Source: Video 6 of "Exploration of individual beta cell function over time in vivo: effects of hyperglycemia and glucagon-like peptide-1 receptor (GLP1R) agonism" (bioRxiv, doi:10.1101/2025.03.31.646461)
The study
The authors graft mouse pancreatic islets into the anterior chamber of the eye of living mice and film calcium in individual beta cells over days, in healthy hosts and in diabetes models, and test a GLP1R agonist.

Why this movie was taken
It is the second of three sessions (days 0, 1 and 7) on one islet in a control host (label "Day-1 CTR"): wild type, regular chow, 21 weeks after grafting, under isoflurane, no drug given. Donor beta cells express the calcium sensor GCaMP6f (green, brighter when calcium rises). Magenta is presumably PA-mCherry, delivered by adenovirus before grafting; it became fluorescent spontaneously in some cells and serves as landmarks for finding the same plane again. Single-panel, single-plane confocal recording, acquired at about 3 Hz; poor or blurred frames may have been removed and the series aligned. Printed clock 0 to 698.60 s; many file frames are repeats. Scale bar 25 µm.

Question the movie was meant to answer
How does beta-cell calcium behave over time and across the islet in this session, and how does it compare, cell by cell, with the other days?

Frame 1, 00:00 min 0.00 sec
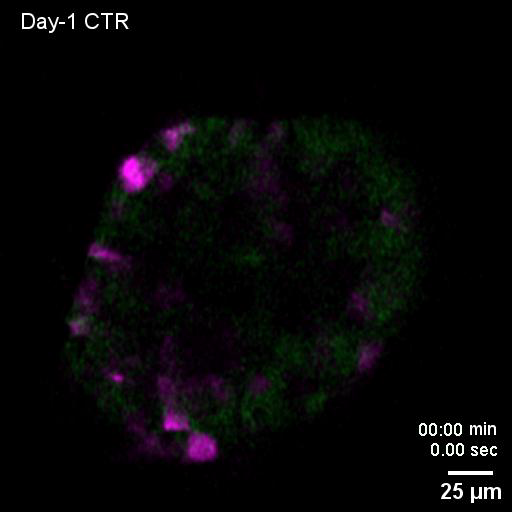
This is a mouse islet living in the eye of a host, about 21 weeks after grafting, so host vessels have probably long since supplied it with blood. Its beta cells are known to sense glucose by metabolising it: rising ATP closes KATP channels, the membrane depolarises, voltage-gated calcium channels open, and calcium entry triggers insulin release. Gap junctions of connexin36 couple neighbours, so in other islets calcium often rises in pulses or waves shared by many cells. GCaMP6f in the donor beta cells will report those rises here, with no drug given, at whatever blood glucose the anaesthetised, healthy host maintains.

At the start the islet appears to be between pulses: GCaMP6f is faint across the beta cells of the outer rim, and no cell or group stands out as strongly active. One frame cannot separate a quiet phase from low sensor expression. The dim core need not mean inactive cells, because tissue scatters light from the interior. Cells carrying the presumed PA-mCherry lie mostly at the islet edge, as expected if adenovirus reached mainly surface cells; they mark identity across days, not activity. The coming minutes will test whether calcium rises together, travels, or stays local.

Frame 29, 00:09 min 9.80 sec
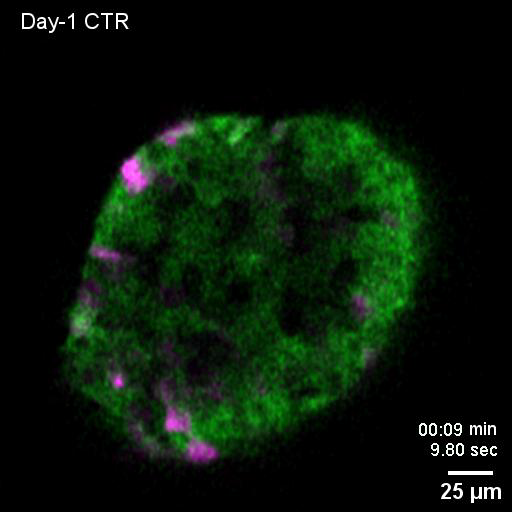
The islet's beta cells have fired together. A patch of cells at the upper-left rim, beside the brightest PA-mCherry landmark, is the first to show raised GCaMP6f, at 2.8 s while the rest stays dim; by 4.2 s calcium is up round the whole rim, including the opposite side, and in the core, and it remains up at 9.8 s. Landmark cells do not brighten in parallel, so a focus shift is an unlikely cause.

The early patch is probably where cells crossed the threshold for depolarisation first, with current passing through connexin36 junctions to recruit neighbours. If so, the wave crossed roughly 170 µm in under 3 s, at least 60 µm/s, far too fast for calcium diffusion alone. One onset does not establish a fixed leader, and the front itself was not caught here.

The core also lights up, so the earlier dimness was largely a quiet phase. Gaps that stay dark are probably vessels, non-beta cells or beta cells lacking sensor. The sustained rise suggests continuing calcium entry, which would drive insulin release.

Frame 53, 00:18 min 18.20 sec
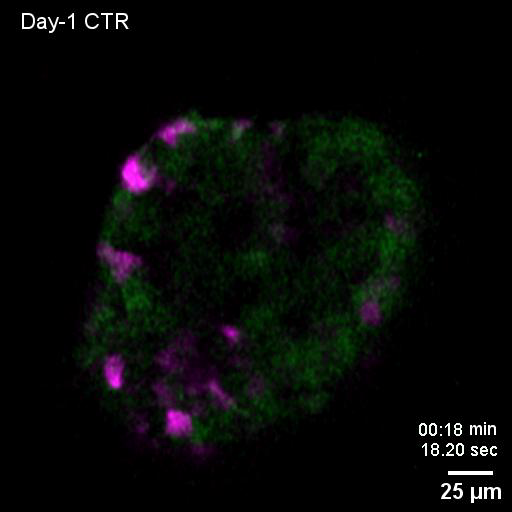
The islet ends its shared calcium pulse: GCaMP6f stays high in the beta cells until about 12.6 s, then falls across the section between 14.0 and 16.8 s, and is low at 18.2 s. The high phase thus lasted roughly 10 s. Gap-junction coupling probably helps the cells repolarise nearly together, as calcium-activated and KATP potassium currents close voltage-gated channels while SERCA and plasma-membrane pumps clear calcium. GCaMP6f usually decays in under a second, so the fall over several seconds probably reflects calcium clearance or staggered shut-off more than sensor lag.

At 14.0 s the right rim is still bright while the left side and core have dimmed, even against the similar plane at 11.2 s. The side that fired first may therefore switch off first. But PA-mCherry cells come and go as tissue motion shifts the plane, so this order is tentative. Landmarks remain bright while GCaMP6f falls, arguing against general signal loss. Insulin release would be expected to wane now.

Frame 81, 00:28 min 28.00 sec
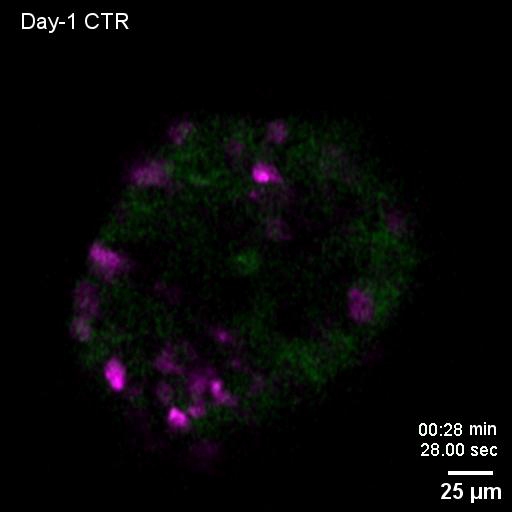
The islet stays in its silent phase: no beta cell or group fires, and the upper-left patch that led the last rise has not brightened again. GCaMP6f is low by 18.2 s and fades slightly further around the rim, including between the similar planes at 21.0 and 26.6 s, probably the tail of calcium clearance. The cells have now been quiet for roughly 10 s, about as long as the pulse lasted.

The beta cells are probably held hyperpolarised, with voltage-gated channels closed, while potassium currents slowly relax and metabolism rebuilds the drive to fire. Coupling could help here too, because quiet neighbours restrain any cell that starts early. Insulin release should be low.

One small spot in the core stays faintly brighter, but it disappears at 21.0 and 26.6 s as tissue motion shifts the plane. It is more likely a cell with more sensor or higher resting calcium than one pulsing alone. The next onset will give the period.

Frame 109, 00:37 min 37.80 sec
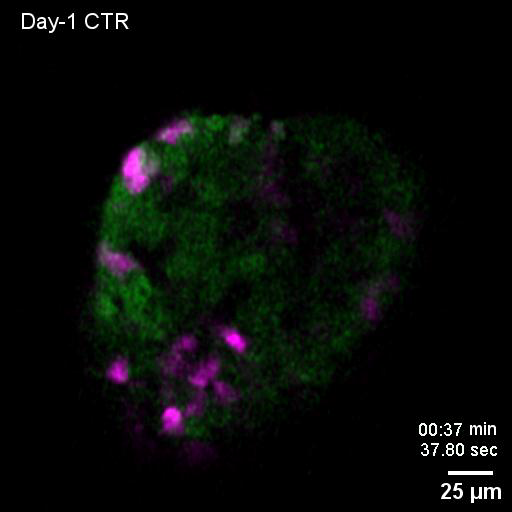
The islet starts its second calcium pulse, and this time the recruitment is caught partway. Its beta cells stay quiet through 36.4 s; by 37.8 s GCaMP6f has risen along the left and upper-left rim and into the core, while the right side remains near its silent level. Some active cells show a bright cytosol around a dark nucleus, as expected for this sensor. The plane shifts here too, but no earlier shift brightened this region so much.

The same side leads as at 2.8 s, which strengthens the case for a recurring early region, though two pulses cannot prove fixed pacemaker cells. These cells are probably more excitable or metabolically ahead, and pass depolarising current through gap junctions. If the rise began at the left rim, it covered about 90 µm in under 1.4 s, at least 65 µm/s.

Onsets lie about 35 s apart: roughly 10 s active, then about 20 s silent, so slow potassium currents or metabolic oscillation could set the interval.

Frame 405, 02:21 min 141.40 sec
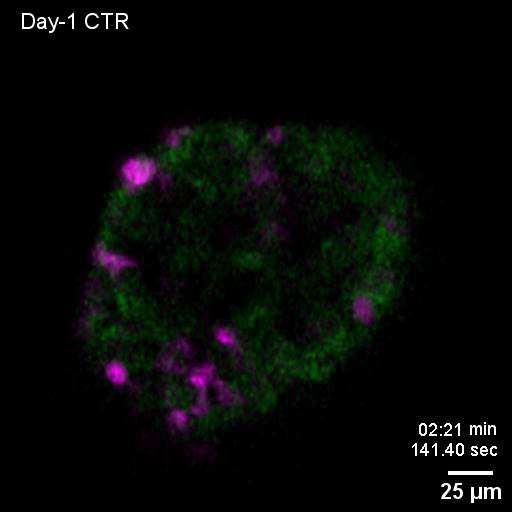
The islet keeps cycling, but the pulses now start on the opposite side. The left-sided pulse of 37.8 s reaches the right rim by 39.2 s and has largely ended by 50.4 s. The next begins along the right and upper-right rim at 84.0 s, with the left-hand cells following about 1–3 s later, and ends near 100 s. Another starts at the upper right at 120.4 s, fills the section by 123.2 s and is clearing by 138.6 s. The left side therefore holds no fixed pacemaker; different groups of cells can probably reach threshold first, and gap junctions recruit the rest.

The onsets lie about 46 and then 36 s apart, so the interval varies. The last two pulses are also longer, about 16–17 s against 11 s for the first two, as if the slow potassium currents or metabolic feedback that end a pulse built up more slowly.

At 99.4 and 137.2 s the right rim still holds high calcium while the left side and core have largely switched off. As the right also fired first, early-firing cells need not stop first. Its cells probably sustain calcium entry longer, though less scattering there could exaggerate the delay.

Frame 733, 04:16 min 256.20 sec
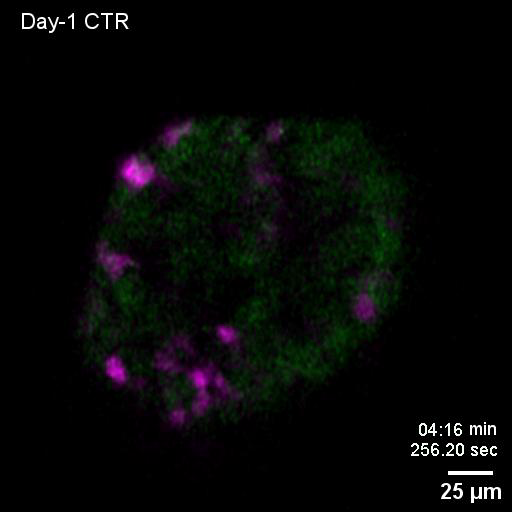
The islet's beta cells fire three more shared pulses, and the starting side changes among them. Calcium rises first along the right rim at 159.6 s and again at 204.4 s, while the left and core stay quiet for another second or more. At 239.4 s the upper-left rim and adjoining core light up instead, with the right near its silent level, and the whole section is active by 240.8–242.2 s. The left group that led the first two pulses can thus still lead, so the start probably goes to whichever region recovers excitability first, with coupling recruiting the others.

Counting from 120.4 s, the onsets are about 39, 45 and 35 s apart. The drive to fire is therefore sustained, but slow potassium currents or metabolism probably vary enough to shift the interval.

Calcium is falling at 218.4 s in the second pulse and by 252.0 s in the third, when the right rim is still raised while the left side and core have dimmed; it is low by 256.2 s. After this left-sided start, the first group to fire also stops first. The small core spot brightens and dims with its neighbours, so it is probably a coupled, sensor-rich cell. Pulsatile insulin release would be expected to follow.

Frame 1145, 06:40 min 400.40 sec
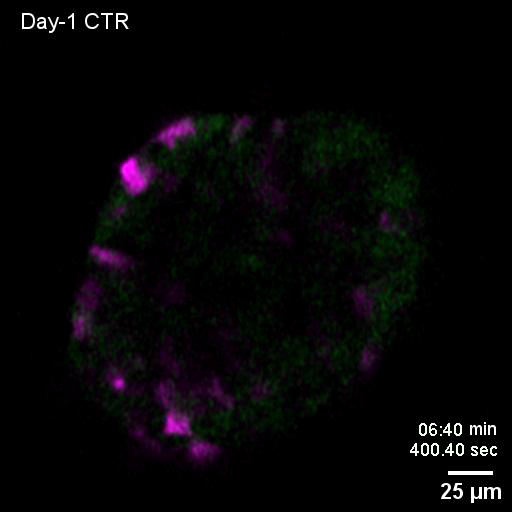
The islet's beta cells still fire as one unit more than six minutes in, but with a changing interval. Three pulses occur, all starting along the right rim, at 275.8, 326.2 and 368.2 s. From 239.4 s these onsets are about 36, 50 and 42 s apart. Before the second, the whole section is silent for about 40 s, and no region shows a local or failed rise. Metabolic drive probably dipped, or potassium currents relaxed more slowly, and then recovered.

Recruitment is slower here. Calcium is still largely confined to the right at 327.6 s and fills the section only by 329.0 s; in the next pulse the lower-left cells follow the right by about 3 s. A wave crossing the islet at this pace moves at roughly 50–60 µm/s, still consistent with current passing through gap junctions.

The order of switching off reverses once. At 338.8 and 340.2 s the left and lower rim keep high calcium after the right has dimmed, so here the cells that fired first stopped first. In the following pulse the right again lasts slightly longer. Late switch-off on the right is therefore not just a product of its brighter signal. The cells are quiet again from 387.8 to 400.4 s.

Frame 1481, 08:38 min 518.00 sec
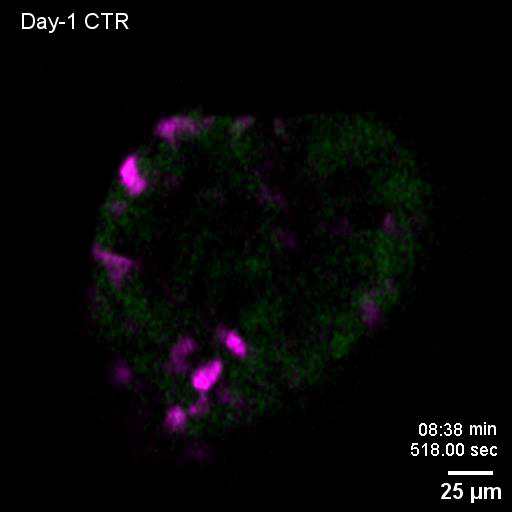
The islet's beta cells fire three more shared pulses and return to silence. At 411.6 s calcium is already up along both the upper-left and right rims while the lower left and core lag, so two separate regions may have reached threshold almost together, or a wave from one crossed the top between views. The next two start on the right: at 449.4 s the right rim rises alone, and at 490.0 s the right and upper rim are high while the left side and core stay dim. The left side is active within about 2 s each time.

The 490.0 s plane shares several landmarks with that at 504.0 s, where the left and core cells are bright, so their earlier dimness was probably real delay. Such repeated right-sided starts suggest that these rim cells are often the most excitable or metabolically ahead, while coupling still recruits everyone.

From 368.2 s the onsets are about 43, 38 and 41 s apart, steadier than before, and each pulse lasts roughly 15–17 s. Calcium then falls over the whole section at 504–507 s, with only a faint remnant on the right, so the switch-off is nearly simultaneous this time. The drive to fire, and probably pulsatile insulin release, is sustained.

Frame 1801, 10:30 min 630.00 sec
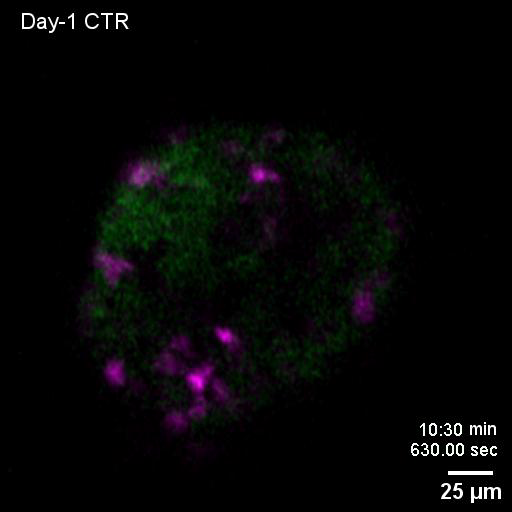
The islet's beta cells complete two shared pulses, separated by an unusually long silence, and begin a third from the opposite side. The first starts at the upper right at 533.4 s, fills the section by 536.2 s and has ended by about 550 s. The cells then stay quiet for some 40 s with no region rising on its own, so the drive to fire probably weakened across the islet rather than recruitment failing locally. Firing resumes at 592.2 s along the right and upper-right rim, about 59 s after the previous start, and the whole section is active by 596.4 s.

By 610.4 s calcium is low, and the cells stay silent through 624.4 s. At 630.0 s the upper-left rim and adjoining core light up while the right remains near baseline, close to where the first pulse began at 2.8 s. The starts at 592.2 and 630.0 s show similar PA-mCherry landmarks, so a plane shift is a poor explanation. At least two regions can therefore lead, probably whichever recovers excitability first; the new pulse has not yet spread.

The right rim both led at 592.2 s and stayed high at 606.2 s after the left and core had dimmed, so its cells probably sustain calcium entry longer in this pulse.

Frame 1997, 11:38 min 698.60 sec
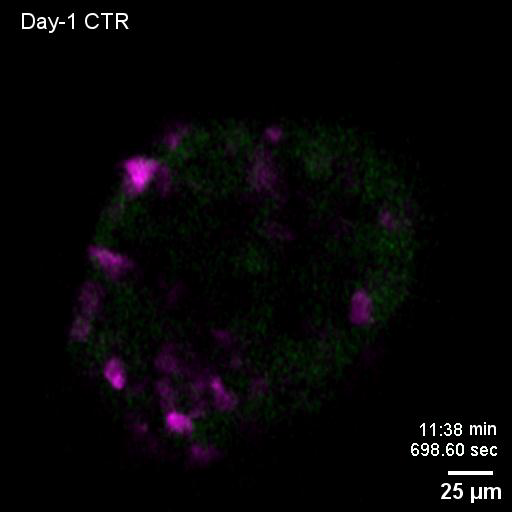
The left-sided start of 630.0 s recruits the islet: calcium is up across most of the section by 631.4 s, reaches the lower right last, and has fallen by about 645 s, with the right rim dimming last. The beta cells then fire one more shared pulse and end the session silent but still rhythmic. GCaMP6f is low through 669.2 s, and at 672.0 s it is higher in the left and upper cells than at the right and lower rim. By 674.8 s the whole section is active; calcium falls at 683–685 s and remains low to the end.

The plane at 684.6 s has the same landmarks as that at 672.0 s, yet its right rim is now brighter than the left. The left group therefore probably led this pulse as well and stopped slightly earlier, as if switch-off followed the activation path.

The last two onsets are about 42 s apart, so the rhythm has returned to its usual interval after the long silence. Peak and resting GCaMP6f are both lower than at the start, but their ratio is little changed, so bleaching or a shift in depth is likelier than weaker calcium signalling. Metabolic drive and gap-junction coupling probably keep recruitment complete while the starting site varies. Cell-by-cell stability across days needs the other sessions.

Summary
The grafted beta cells work as one coupled oscillator. Glucose metabolism presumably closes KATP channels and depolarises the cells, voltage-gated channels admit calcium, and connexin36 junctions probably recruit neighbours. Potassium currents and calcium pumps then probably end each pulse, although GCaMP6f shows only the calcium.

The islet fires 17 pulses in 698.6 s, averaging 42 s apart. Each engages nearly the whole section within about 1–4 s and lasts roughly 10–17 s, so cells are silent about two thirds of the time. The first begins on the upper left at 2.8 s, covers the section by 4.2 s and is over by 18.2 s.

The rhythm persists but is not steady. Most intervals are 35–46 s, with two longer ones of about 50 s (275.8 to 326.2 s) and 59 s (533.4 to 592.2 s). Onsets also move: eleven start on the right or upper right, four clearly on the left or upper left (2.8, 37.8, 239.4 and 630.0 s) and probably a fifth at 672.0 s, and at 411.6 s both sides are already active. Insulin release would be expected to pulse too, but was not measured.

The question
Within this session the answer is clear: calcium repeatedly rises and falls across nearly the whole section, and the rim, more often the right, starts it. The right rim also dims last in about half of the pulses, but the order reverses at 338.8–340.2 s. Peaks and resting signal both fade over the session while their ratio holds, so the pulses do not clearly weaken.

At the level of the whole islet, the other sessions of the same islet look different. On day 0 eight pulses about 30–50 s apart give way to roughly 100 s of silence, an active phase of about 95 s with one partial dip, and another long silence. On day 7 about 23 pulses come mostly 22–33 s apart, with two gaps of about 55 s, and start on the right in many early pulses but on the left in several later ones. Shared pulsing thus persists over a week while its pattern changes. Blood glucose and depth of anaesthesia in each session are not shown and could explain this. The cell-by-cell comparison is not answered: tissue motion shifts the plane, and individual traces matched by PA-mCherry landmarks are needed. One control islet says nothing about diabetes or GLP1R agonism.

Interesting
1. Opposite regions can start pulses, even consecutively (592.2 then 630.0 s), yet the right leads about twice as often. The start may belong to whichever group recovers first, with a bias toward one side, rather than to a fixed pacemaker. I am fairly sure of this in the plane seen. In isolated islets imaged in 3D, leaders also lie at the periphery and often change between waves (PMC11820133). An unseen wave from another depth could enter on either side. Fast volume imaging, then silencing each region optogenetically, would test this.

2. The right rim often stays active longest, whether or not it leads, and the lag of about 1–3 s remains when each region is scaled to its own peak. Its cells may have longer calcium entry or slower clearance, or a different blood supply. My confidence is moderate, because plane shifts add about a second of uncertainty. Single-cell decay times at constant depth and vessel labelling would separate these.

3. Two silent gaps are unusually long, after which pulsing resumes in full. No region fires alone during them, so failed recruitment is unlikely in this plane; a brief dip in glucose, blood flow or metabolic drive fits better. I am fairly sure of the gaps, though removed frames could alter timing. Original timestamps with simultaneous glucose and blood-flow recording would test this.

